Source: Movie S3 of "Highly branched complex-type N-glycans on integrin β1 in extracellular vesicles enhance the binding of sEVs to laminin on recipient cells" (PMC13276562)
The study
The authors ask whether N-linked sugar chains on small extracellular vesicles (sEVs) released by tumour cells affect how the vesicles attach to laminin on recipient cells. They alter the sugars by enzyme treatment, gene knockout or mutation.

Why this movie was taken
It shows the ST6GAL1 knockout condition; other movies show sEVs from intact and other modified cells. ST6GAL1 adds α2,6-linked sialic acid to N-glycans. Green: single sEVs from ST6GAL1-knockout B16 mouse melanoma cells, labelled with a TMR-tagged tetraspanin (CD81-Halo7 in the main text, CD63-Halo7 in the movie legend; which is right is unsure). Magenta: laminin, antibody-stained, super-resolution dSTORM, each image built from about 5 s of raw frames. Both are on the upper surface of a living mouse fibroblast (iMEF), which is not itself labelled, imaged after sEVs were added for about 30 min. One merged panel after a title card; white arrows were added by the authors. Recorded at 33 frames/s, played at 5; clock in seconds. Scale bar 2 µm.

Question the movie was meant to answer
Where are these sEVs relative to laminin on the cell surface, and how do both behave over time?

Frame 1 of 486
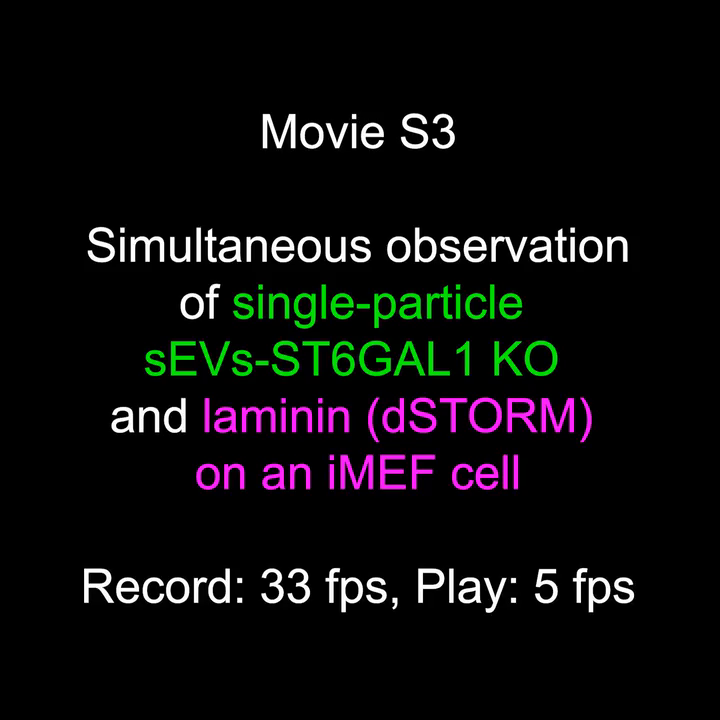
Small vesicles shed by melanoma cells are being tested for how they hold on to laminin carried on a fibroblast's surface. Laminin is a large extracellular matrix glycoprotein that cells retain through receptors such as integrins and dystroglycan. In other work, tumour sEVs bind laminin mainly through their own integrins, α6β1 and α6β4, helped by the ganglioside GM1 (PMC12042775); the integrins sit in the vesicle membrane with tetraspanins. They carry many N-glycans, and in the parent cell's Golgi ST6GAL1 caps such chains with α2,6-linked sialic acid. The cap adds negative charge, can block galectin binding and can alter integrin activity. On bladder cancer sEVs, removing sialic acid weakened integrin β1 binding to fibronectin and vesicle uptake (PMC10983696), but laminin binding need not follow the same rule.

Here the B16 donor cells lack ST6GAL1, so the change lies on the vesicle while the fibroblast's laminin is unmodified. A firmly bound sEV should stay with a laminin structure and move only as that structure moves; a weakly bound one should wander or detach. Laminin is reconstructed over about 5 s, so its faster movements will be averaged out.

This frame is only the title card, naming knockout sEVs and laminin on an iMEF cell. It shows no vesicle or laminin, so their state after about 30 min together cannot yet be judged.

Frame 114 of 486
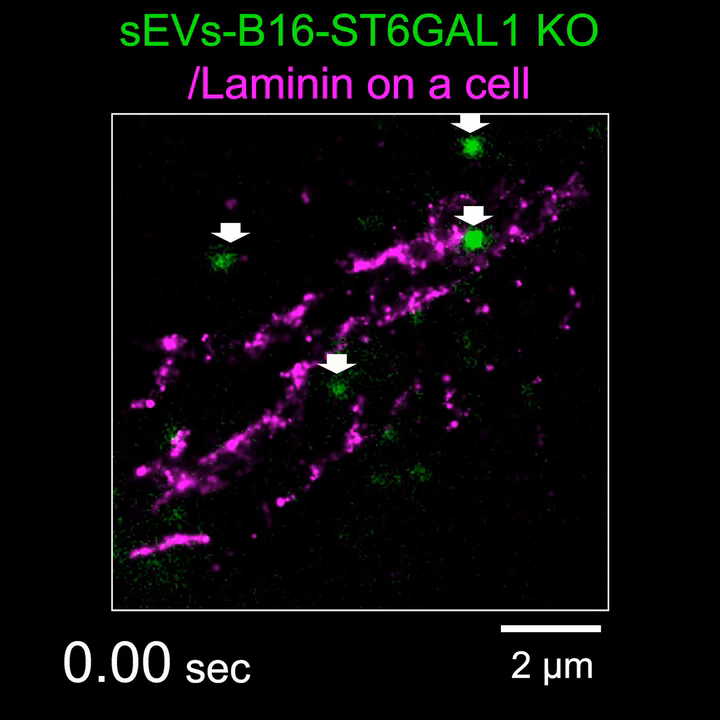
The fibroblast carries its laminin as discontinuous, roughly parallel strands up to a few micrometres long, with isolated puncta between them, and the marked knockout sEVs lie beside it or away from it. Such alignment probably reflects laminin held by receptors coupled to the cytoskeleton or woven in with other matrix fibres, though neither is labelled.

Of the four marked vesicles, one bright sEV blurs over the edge of a dense laminin strand, but its centre is about 0.2 µm beyond that edge. Another lies about 1 µm from the nearest strand, and two dimmer ones lie 0.4–0.5 µm from laminin, one beside only a faint punctum. In earlier work with this kind of assay, sEVs within 100 nm of a matrix edge were counted as colocalized and marked differently from those found alone (PMC12042775). All four here carry the arrow style used there for sEVs alone, so the authors probably scored none as laminin-bound. A faint, unmarked sEV against the middle strand does come within about 0.1 µm.

Some knockout sEVs are therefore held away from detectable laminin, perhaps by other receptors or by laminin the antibody missed. The blur makes overlap weak evidence of contact. Dimmer sEVs may carry fewer tagged tetraspanins or lie out of focus. This is time zero, so binding stability is still unknown.

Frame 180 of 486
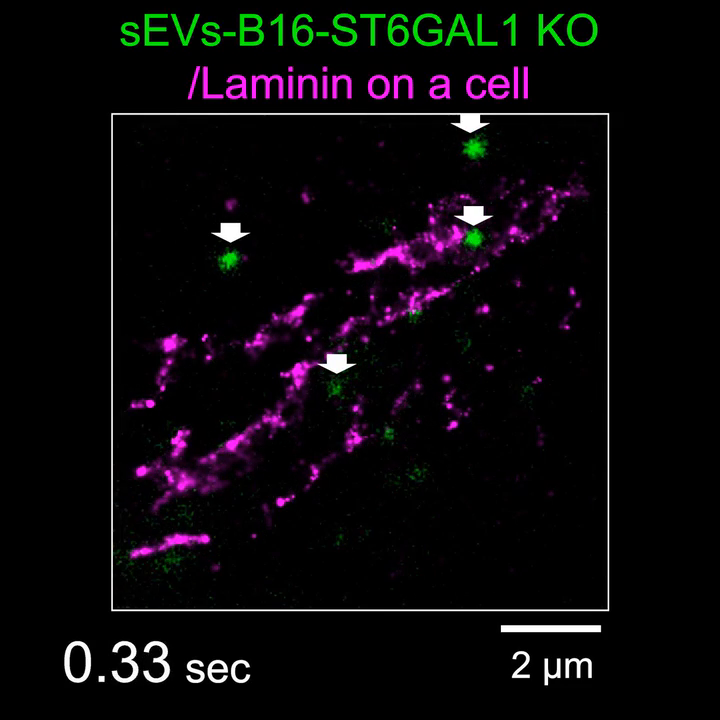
All four marked knockout sEVs stay tethered to the fibroblast over this third of a second, but on holds of different stiffness. A free vesicle about 100 nm across would typically diffuse a couple of micrometres in water in that time. The sEV beside the dense laminin strand is almost fixed, moving no more than about 0.03 µm. The bright one 1 µm from laminin swings about 0.2 µm to one side between 0.12 and 0.18 s, returns by 0.21 s, swings out again at 0.30 s and is back at 0.33 s, as expected if it were held by a flexible tether or a confined receptor.

The left-hand sEV drifts about 0.1 µm toward its faint laminin punctum and brightens. It has probably moved closer to focus, and it is still about 0.3 µm away, so this is not evidence of capture by laminin. The lower sEV stays faint and in place.

The laminin pattern is unchanged, but each image pools about 5 s, so the interval is too short to test its motion. Nor does it show how long these attachments last.

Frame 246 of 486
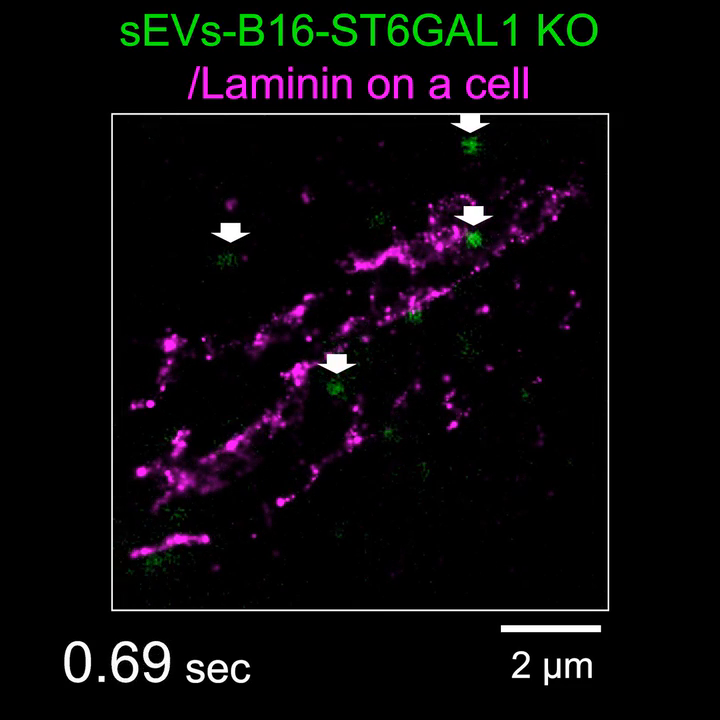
The knockout sEVs remain tethered, and how tightly they are held differs between them. The sEV beside the dense laminin strand keeps its place to within about 0.03 µm while losing more than half its signal. The bright off-laminin one repeats its swing of roughly 0.2 µm to the same side from 0.39 to 0.45 s, then returns and dims. Repeated swing and return fits a loose tether or a receptor trapped in a small membrane domain, rather than detachment.

The left-hand sEV fades to a small fraction of its earlier signal and slips back less than 0.1 µm toward its starting place, without merging with its laminin punctum. Because it was also dimmer at the start and then brightened, focus changes from a fluctuating tether or membrane probably contribute. TMR bleaching must contribute as well, since signal falls across most of the field. The lower sEV roughly keeps its brightness, and the unmarked sEV against the middle strand brightens, so bleaching alone cannot explain every change. Fading is therefore not proof of release.

Laminin's pattern holds, as its averaging would favour. One vesicle beside laminin cannot establish that laminin provides the firmer hold.

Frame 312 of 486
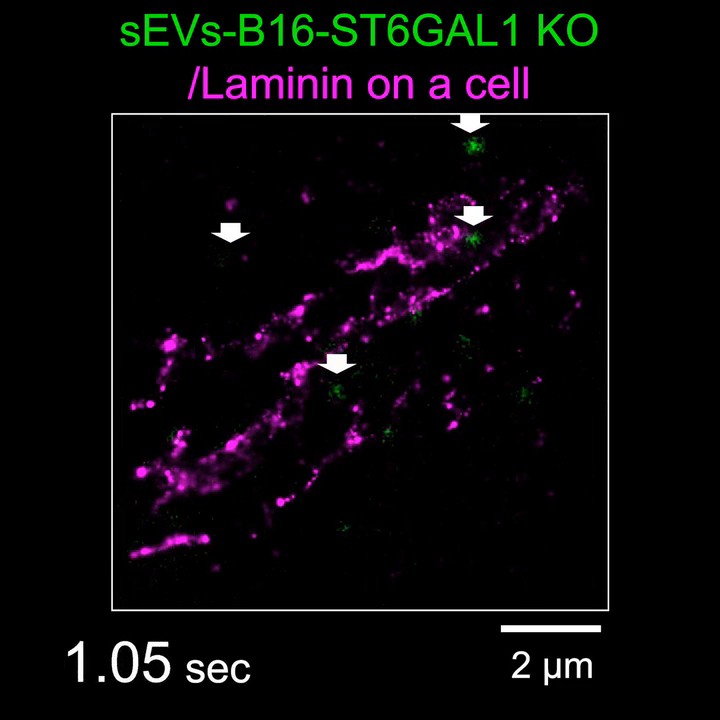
The knockout sEVs stay tethered through the first second, and the difference in how firmly they are held persists. The sEV beside the dense strand remains within about 0.04 µm while it dims. The bright off-laminin one keeps swinging, about 0.1 µm to one side at 0.75 s and then to the opposite side near 0.84 and 0.99 s, so it ranges over more than 0.25 µm. It is dimmer too, but poor localization is unlikely to cause this, because the still dimmer sEV beside the strand does not appear to move. The lower sEV holds its place to within several hundredths of a micrometre. The unmarked sEV against the middle strand fades in place, always within about 0.1 µm of laminin, and is the best candidate for laminin contact.

The left-hand sEV almost vanishes, returns weakly at nearly the same spot near 0.99 s, then drops below detection. Its return shows that the earlier fading was not release, but the latest loss could be defocus, bleaching or detachment. Nearly all the sEVs dim, so bleaching is probably the main cause.

Laminin shows no clear rearrangement, still within its averaging time. Loss of ST6GAL1 has therefore not prevented attachment to the cell, but how it alters laminin binding cannot be judged from these few vesicles.

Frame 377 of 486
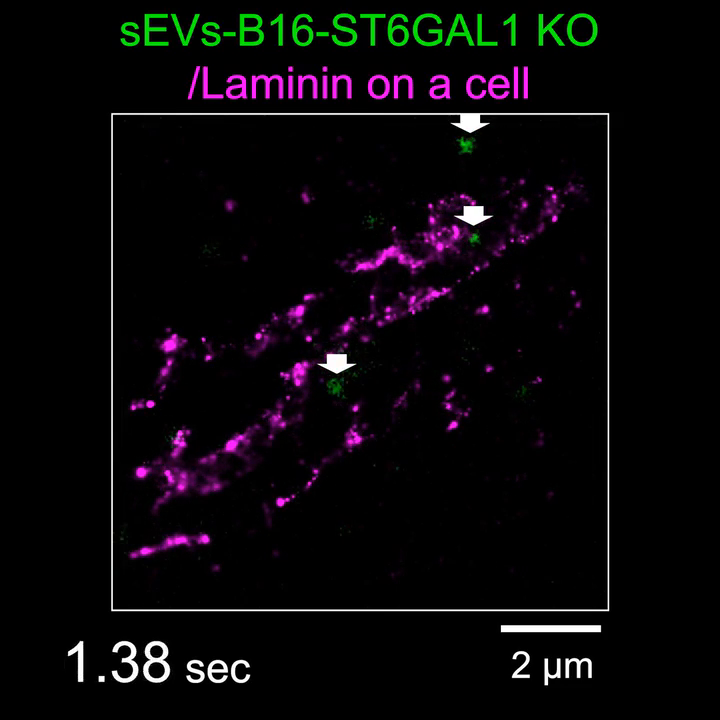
The three sEVs still marked stay bound to the fibroblast, while the fate of the left-hand one is unclear. The sEV beside the dense laminin strand remains within about 0.03 µm of its place, though dimmer, and the lower one within about 0.1 µm. The bright off-laminin sEV shifts roughly 0.2 µm between 1.14 and 1.29 s and then mostly stays on that side, as a flexible tether or slightly mobile receptor would allow.

The authors' marker for the left-hand sEV ends after 1.08 s, yet a very faint spot appears near its old site at 1.14 s and, by 1.29 s, lies about 0.25 µm away, farther from the laminin punctum. If this is the same vesicle, the earlier disappearance was not release and its hold may have loosened, but another dim sEV could have come into focus there.

The unmarked candidate on the middle strand fades out, whereas one above the upper strand brightens, so bleaching and focus changes still obscure attachment lifetimes. Laminin keeps its pattern.

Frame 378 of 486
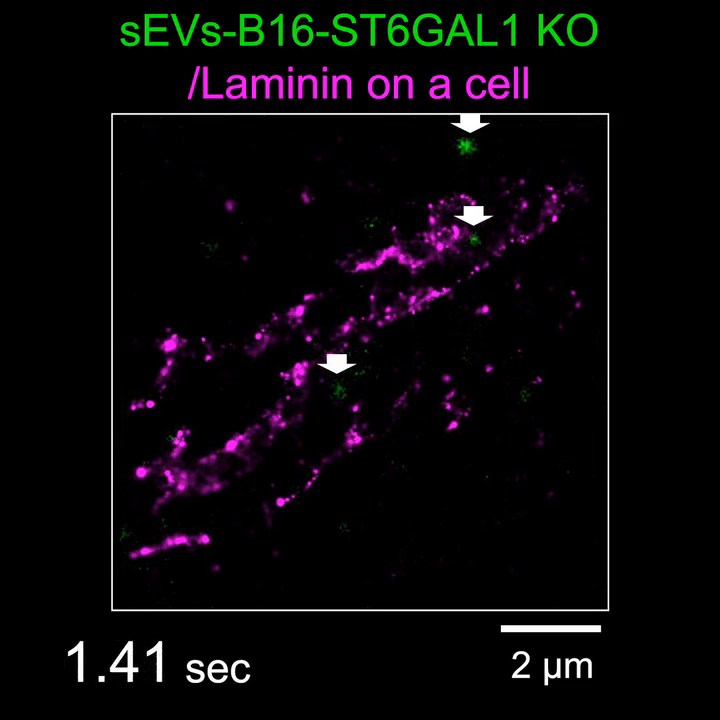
The knockout sEVs show no resolvable change in binding over this single 0.03 s step. The sEV beside the dense laminin strand and the bright off-laminin one both hold their places. The lower sEV dims, and its centre shifts by less than 0.1 µm, too little to separate from uncertainty in locating so faint a spot. A free 100 nm vesicle would typically diffuse more than half a micrometre in this time, so all three are still probably tethered.

The off-laminin sEV brightens slightly as the lower one fades. Bleaching cannot explain the gain, so photon noise or small focus changes probably contribute, and the dimming is not evidence of release. The faint spot near the left-hand sEV's old site also stays put, which suggests a held vesicle rather than one drifting past, though its identity remains unsure. Laminin is unchanged, as expected from its roughly 5 s averaging.

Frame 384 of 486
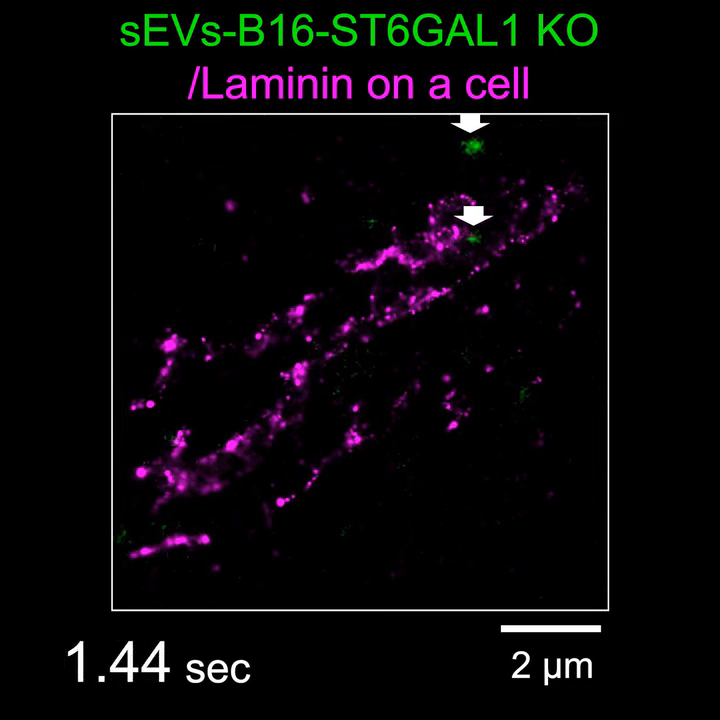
The lower knockout sEV drops to scattered signal within one 0.03 s step, and its marker ends, so its tether may have given way. A released vesicle would typically diffuse out of view this fast. However, sEVs in related work carried only about four to five tagged tetraspanins each (PMC12042775), so loss of the last TMR dyes by bleaching or blinking, or a small focus change, could look the same. The faint spot near the left-hand sEV's old site drops below clear detection too, which makes a signal limit at least as likely as release.

The two sEVs still marked remain held. The one beside the dense laminin strand stays in place, while the bright off-laminin one shifts about 0.15 µm back toward its central position, within its earlier range. One vesicle of each kind cannot show whether laminin gives the firmer hold.

The laminin segment now visible above the lower site was mostly hidden by the marker, so it is not new growth. It lies roughly 0.7 µm from where that sEV sat, leaving it off laminin.

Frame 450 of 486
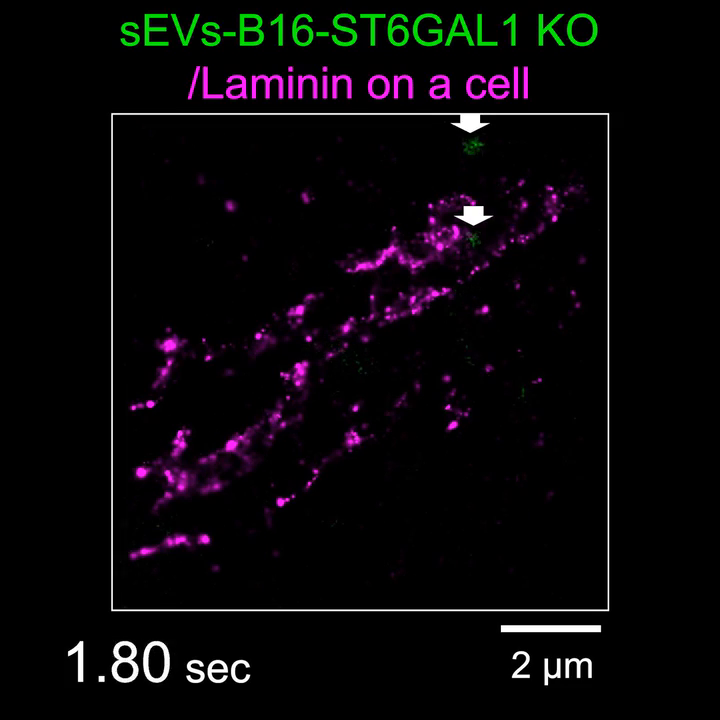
The two knockout sEVs still marked remain tethered for another 0.36 s, and the off-laminin one again shows its freedom. It swings about 0.2 µm to one side between 1.65 and 1.68 s, is still there at 1.74 s, and is back near its central position by 1.77 s. Like the excursions of the first half second, which went to the same side, this return suggests confinement, by a flexible tether or a receptor trapped in a small membrane domain.

The sEV beside the dense strand stays within about 0.03 µm. Now that its spot is small and faint, it can be seen to lie mostly beyond the strand's bright edge, its centre about 0.2–0.3 µm from it. Some weaker laminin signal lies nearer, so it may be held by sparse laminin or by another receptor.

Both vesicles are dimmer by 1.80 s, probably mainly from bleaching. The lower sEV does not convincingly return, leaving its release unresolved. Laminin's main strands are unchanged.

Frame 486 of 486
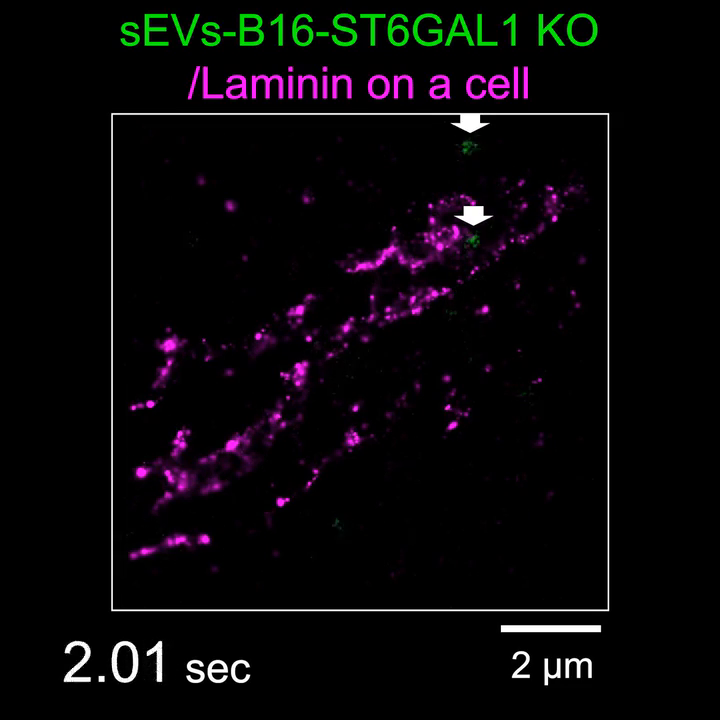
The two knockout sEVs still marked outlast the movie on the fibroblast, so each has held on for at least 2 s, with no release seen. The one about 1 µm from laminin jitters over roughly 0.2 µm in this last interval without escaping, again as expected from a flexible tether or a confined receptor. Over the whole record it covers about 0.35 µm, mostly along one axis, and its spread stops growing after the first tenth of a second or so, which is the mark of confinement. The one just beyond the dense strand's edge keeps its place within about 0.03 µm, and its partial recovery in signal by 2.01 s suggests that focus or photon noise adds to bleaching.

Laminin's main strands stay put, though their signal weakens and images pooled over about 5 s could not reveal quick movements within this 2 s record.

Vesicles from cells without ST6GAL1 can therefore be held both off and beside detectable laminin. The off-laminin one is probably retained by other receptors or unstained laminin. Stillness alone does not identify laminin as the anchor, because in the companion movie of MGAT5-knockout sEVs, vesicles well away from laminin are just as still. Whether the knockout weakens laminin binding needs many vesicles, compared with intact sEVs.

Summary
Small vesicles from melanoma cells settle on a fibroblast that carries laminin as broken, roughly parallel strands. In other work, integrins α6β1 and α6β4 on such vesicles grip laminin, helped by the ganglioside GM1 (PMC12042775); here the donor cells cannot add ST6GAL1's α2,6-sialic acid. At time zero the four marked sEVs lay about 1 µm from laminin, 0.2 µm beyond the edge of a dense strand, beside a faint punctum, and roughly half a micrometre from laminin. None moved like a free vesicle in the first 0.33 s. The sEV beside the strand stayed within about 0.05 µm for 2.01 s. The bright off-laminin one kept swinging and returning throughout, over about 0.35 µm in all, so it was probably held by a flexible tether or confined receptor. The left-hand sEV's marker ended after 1.08 s, though a faint spot lingered nearby, and the lower one's signal was lost by 1.44 s. Release, defocus and bleaching all remain possible, with bleaching likely to matter most because nearly every sEV dims. Laminin's main strands persisted.

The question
The movie answers partly. None of the four marked knockout sEVs was centred within 100 nm of clear laminin: frames 114 and 180 show three well away and one about 0.2 µm beyond a dense strand's bright edge. All four carry the arrow style that earlier work with this kind of assay used for sEVs not colocalized with laminin (PMC12042775), whereas the companion movie of intact sEVs uses a second style for several at or near laminin. That fits weaker laminin association in the knockout, but these are a few chosen vesicles, and one faint unmarked knockout sEV stays within about 0.1 µm of the middle strand from 0 s until it fades after 1.05 s. Frames 180 to 486 show two sEVs remaining for the full 2 s, one nearly fixed beside laminin and one confined but mobile away from it; frame 384 shows the lower one's unexplained loss. Laminin kept its main pattern, but pooling over about 5 s could hide movement. Many more vesicles in each condition are needed to judge the knockout's effect.

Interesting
1. The sEV beside laminin is nearly fixed, while the one 1 µm away swings along mostly one axis. It may hang from a non-laminin receptor, such as a proteoglycan, or from sparse laminin. Confinement is fairly sure, the receptor a guess. Laminin need not be what stiffens the hold, because off-laminin sEVs from MGAT5-knockout cells are just as still in their own movie. Track many sEVs after heparinase or integrin blockade, with a second laminin antibody.

2. The left-hand sEV fades, returns near its old site by 0.99 s, and a very faint spot then lies about 0.25 µm away, farther from its punctum, by 1.29 s. It could be bobbing on moving membrane before loosening its hold, but bleaching or another vesicle could mimic this. My confidence is low. Three-dimensional tracking with a brighter, more stable dye and a membrane marker would separate these.

3. Laminin forms beaded, aligned strands. Cytoskeleton-coupled receptors or another matrix fibre may organise it. The alignment is clear, the cause unsure, and dSTORM sampling may exaggerate the beading. Co-image fibronectin, integrin β1 and actin, then inhibit myosin and follow the strands for minutes.

